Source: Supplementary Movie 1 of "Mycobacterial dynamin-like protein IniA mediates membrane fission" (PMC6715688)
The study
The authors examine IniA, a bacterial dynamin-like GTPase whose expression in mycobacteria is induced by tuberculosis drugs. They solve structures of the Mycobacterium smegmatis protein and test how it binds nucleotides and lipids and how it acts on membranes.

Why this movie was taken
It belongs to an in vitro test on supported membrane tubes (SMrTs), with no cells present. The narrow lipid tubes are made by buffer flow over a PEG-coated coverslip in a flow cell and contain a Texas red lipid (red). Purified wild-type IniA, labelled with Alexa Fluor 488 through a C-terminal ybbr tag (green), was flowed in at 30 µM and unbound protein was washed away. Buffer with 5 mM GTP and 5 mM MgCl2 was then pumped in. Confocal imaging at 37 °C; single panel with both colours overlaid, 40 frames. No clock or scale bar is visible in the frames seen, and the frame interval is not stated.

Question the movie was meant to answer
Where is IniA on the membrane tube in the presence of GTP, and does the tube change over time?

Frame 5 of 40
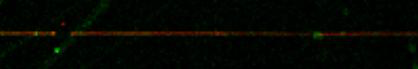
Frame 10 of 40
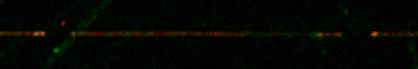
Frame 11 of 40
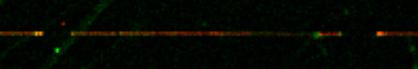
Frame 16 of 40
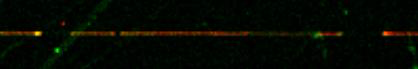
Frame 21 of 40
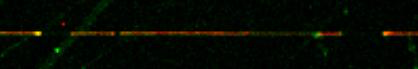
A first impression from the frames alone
A long stretch loses most of its lipid, keeps its IniA, is not seen to part, and partly refills. Texas red in this stretch falls from frames 4 to 5 onward to about a sixth of mid-tube by frames 9 to 10, while its IniA share stays normal. It then recovers to about 0.4 and keeps a fairly sharp boundary after about frame 11. Local defocus should dim both labels. On diffraction-limited tubes lipid signal reports membrane per length, so an extended IniA-coated narrowing is plausible, and it would mean narrowing and scission can be uncoupled. The missing lipid is not clearly accounted for: the nearby stub that brightens is much shorter. Flow-driven stretching after the first cut is an alternative, and the exact boundary may be sharpened by compression blocks.

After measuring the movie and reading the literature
A lipid tube thins but keeps its protein
In the single movie of the bacterial protein IniA on one lipid tube, one stretch of about 22 µm loses most of its lipid signal within a few minutes while its IniA signal does not measurably change, and it stays dim but apparently connected while the tube is cut elsewhere; what drains the lipid is untested.

What could not be tested comes first. There is one movie of one tube, with no radius calibration and no time-lapse without IniA or GTP. The one available test of IniA as local cause did not support it: IniA level does not predict where the tube thins (25 windows, rho +0.32, p=0.12).

IniA is a bacterial dynamin-like protein that the authors report cuts membrane tubes with GTP. Three cuts are marked in the paper. A further event is visible but undiscussed: a stretch of about 22 µm loses most of its lipid signal without being seen to part.

The observation holds. Five of 25 windows, one contiguous block, lose more than half their red relative to mid-tube. Red in the stretch falls to 0.26 of its starting ratio (95% 0.16-0.36) by frames 7-10 and is 0.45 late, while green is 0.97 (0.74-1.29) and 0.98. Where the tube truly opened, green fell to 0.02, so protein loss would have been seen. The published separate-colour panels show the same stretch.

Several details are weaker than first written. Red is clipped at black, and a plausible offset lifts the minimum to 0.38-0.46 and shrinks the refill. An off-tube red spot also dims by a third at frames 7-10, so the lowest point is exaggerated; the loss persists when the spot recovers. Thin red follows overall brightness later (r=0.84). The sturdier recovery is thick membrane advancing from x 224 to 249, though that edge may be sharpened by compression. At frames 9-10 the stretch is too faint to prove it never parted; frames 13, 21, 31 and 39 are continuous.

On such tubes lipid brightness reports membrane area, and dynamin scaffolds lie on dim stretches. Narrowing of a connected tube is the best reading. Why is open. Twenty other coated windows did not thin, and the missing lipid is not found nearby. Lipid drawn off by flow or tension beneath a retained coat is now slightly favoured; BAR coats can keep thick and thin domains side by side. Against it, the first cut lies 60 µm away and should slacken the tube.

Fig. 6b prints the event; the passages read do not discuss it, and a referee's question on constriction received GTPase controls only. The nearest known result is Vps1, which thins tubes that may relax uncut. What is left as new is one uncalibrated example with a bacterial protein: a modest lead, worth repeating with calibrated radius and GTPase-dead and protein-free controls.

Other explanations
1. PASSIVE DRAINAGE OR STRETCH under a retained coat, ~0.45 (now my leading mechanism; untested). For: GTP buffer is pumped in; dimming starts in the same ~30 s as the first cut (frame 4); deepest beside a pinned cluster; other coated tube does not thin and IniA does not predict thinning. Against: the first cut is ~180 px (~60 µm) away and should slacken the tube; the piece's left end at x~70 never moves; mass balance does not close. In mid-tube-pixel units at frames 9-10 the stretch loses 37-39, while 200-225 gains 3-5, the stub 1-5, the right side -5 to +1.
2. ACTIVE IniA CONSTRICTION, ~0.30. For: wild type with GTP, coat retained, known dynamin behaviour. Against: a check as above; IniA not enriched there; the same lipid deficit.
3. TWO TUBES TOGETHER, one retracting, ~0.1. For: sharp edge; remaining 0.3-0.5; modest brightening either side. Against: green should fall too; graded fall; the thick edge moves into the thin stretch (224 to 249). A green loss up to a quarter is within error, so not fully excluded.
4. DEFOCUS, ~0.03 as whole cause. It contributes at frames 7-10 (red spot). Against as cause: green holds, adjacent stub stays bright, red profile width 1.4-1.8 px in the thin stretch and 1.6-1.8 at mid-tube, loss persists late.
5. BLEACHING, ~0.02: local, one colour, partly reversible.
6. PARTED TUBE with IniA left on glass, ~0.05: gaps lose IniA; red is continuous later; but frames 9-10 are too faint to decide.
7. CLIPPING OR CODEC: inflates depth and refill and may sharpen the edge, but cannot make the fall; Fig. 6b's red panels show it, though perhaps from the same compressed file.

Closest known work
NEAREST: PMC13534707 (opened), yeast Vps1 on the same kind of tubes: local dimming read as thinning; constrictions on wide tubes relax without scission; extended scaffolds super-constrict with GTP and show thinning-relaxation cycles. Same: protein-covered dimming, partial recovery, no cut there. Differs: eukaryotic protein, calibrated radius, many tubes. LEFT AS NEW: only that a similar event appears with a bacterial dynamin-like protein, on one tube, over ~22 µm, cause unknown.
PMC6281616 (opened), EHD1 and dynamin1 on SMrTs: dynamin lies on dim membrane (~11 nm); EHD1 bulges thin the tube between them, and not all tubes are cut. Differs: EHD1 thin parts lie between scaffolds.
PMC6286342 (opened), Drp1 constricts and severs tubes; some remain uncut.
PMC5576516 (opened), BAR scaffolds hinder lipid flow; thick and thin domains coexist; tubes thin on pulling. Supports the passive route; different protein and geometry.
PMC2862293 (opened), cyanobacterial BDLP coats very narrow lipid tubes by cryo-EM; static.
PMC12778047 (not opened, abstract only), review-like account of friction-driven scission.
PMC6715688 (source, opened): the only IniA paper the IniA search returned.

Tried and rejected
Defocus: profile width and centroid, red spot as reference; partial contributor at frames 7-10. Spliced frames: none before blank frame 40. Display offset: weakens depth and refill, not the fall. Mass balance with two normalisers: does not close. Gap as positive control for green loss. Two-tube retraction: edge moves the wrong way. IniA level as predictor of thinning: not supported. Bootstrap of both folds. Endpoint panels only by eye.

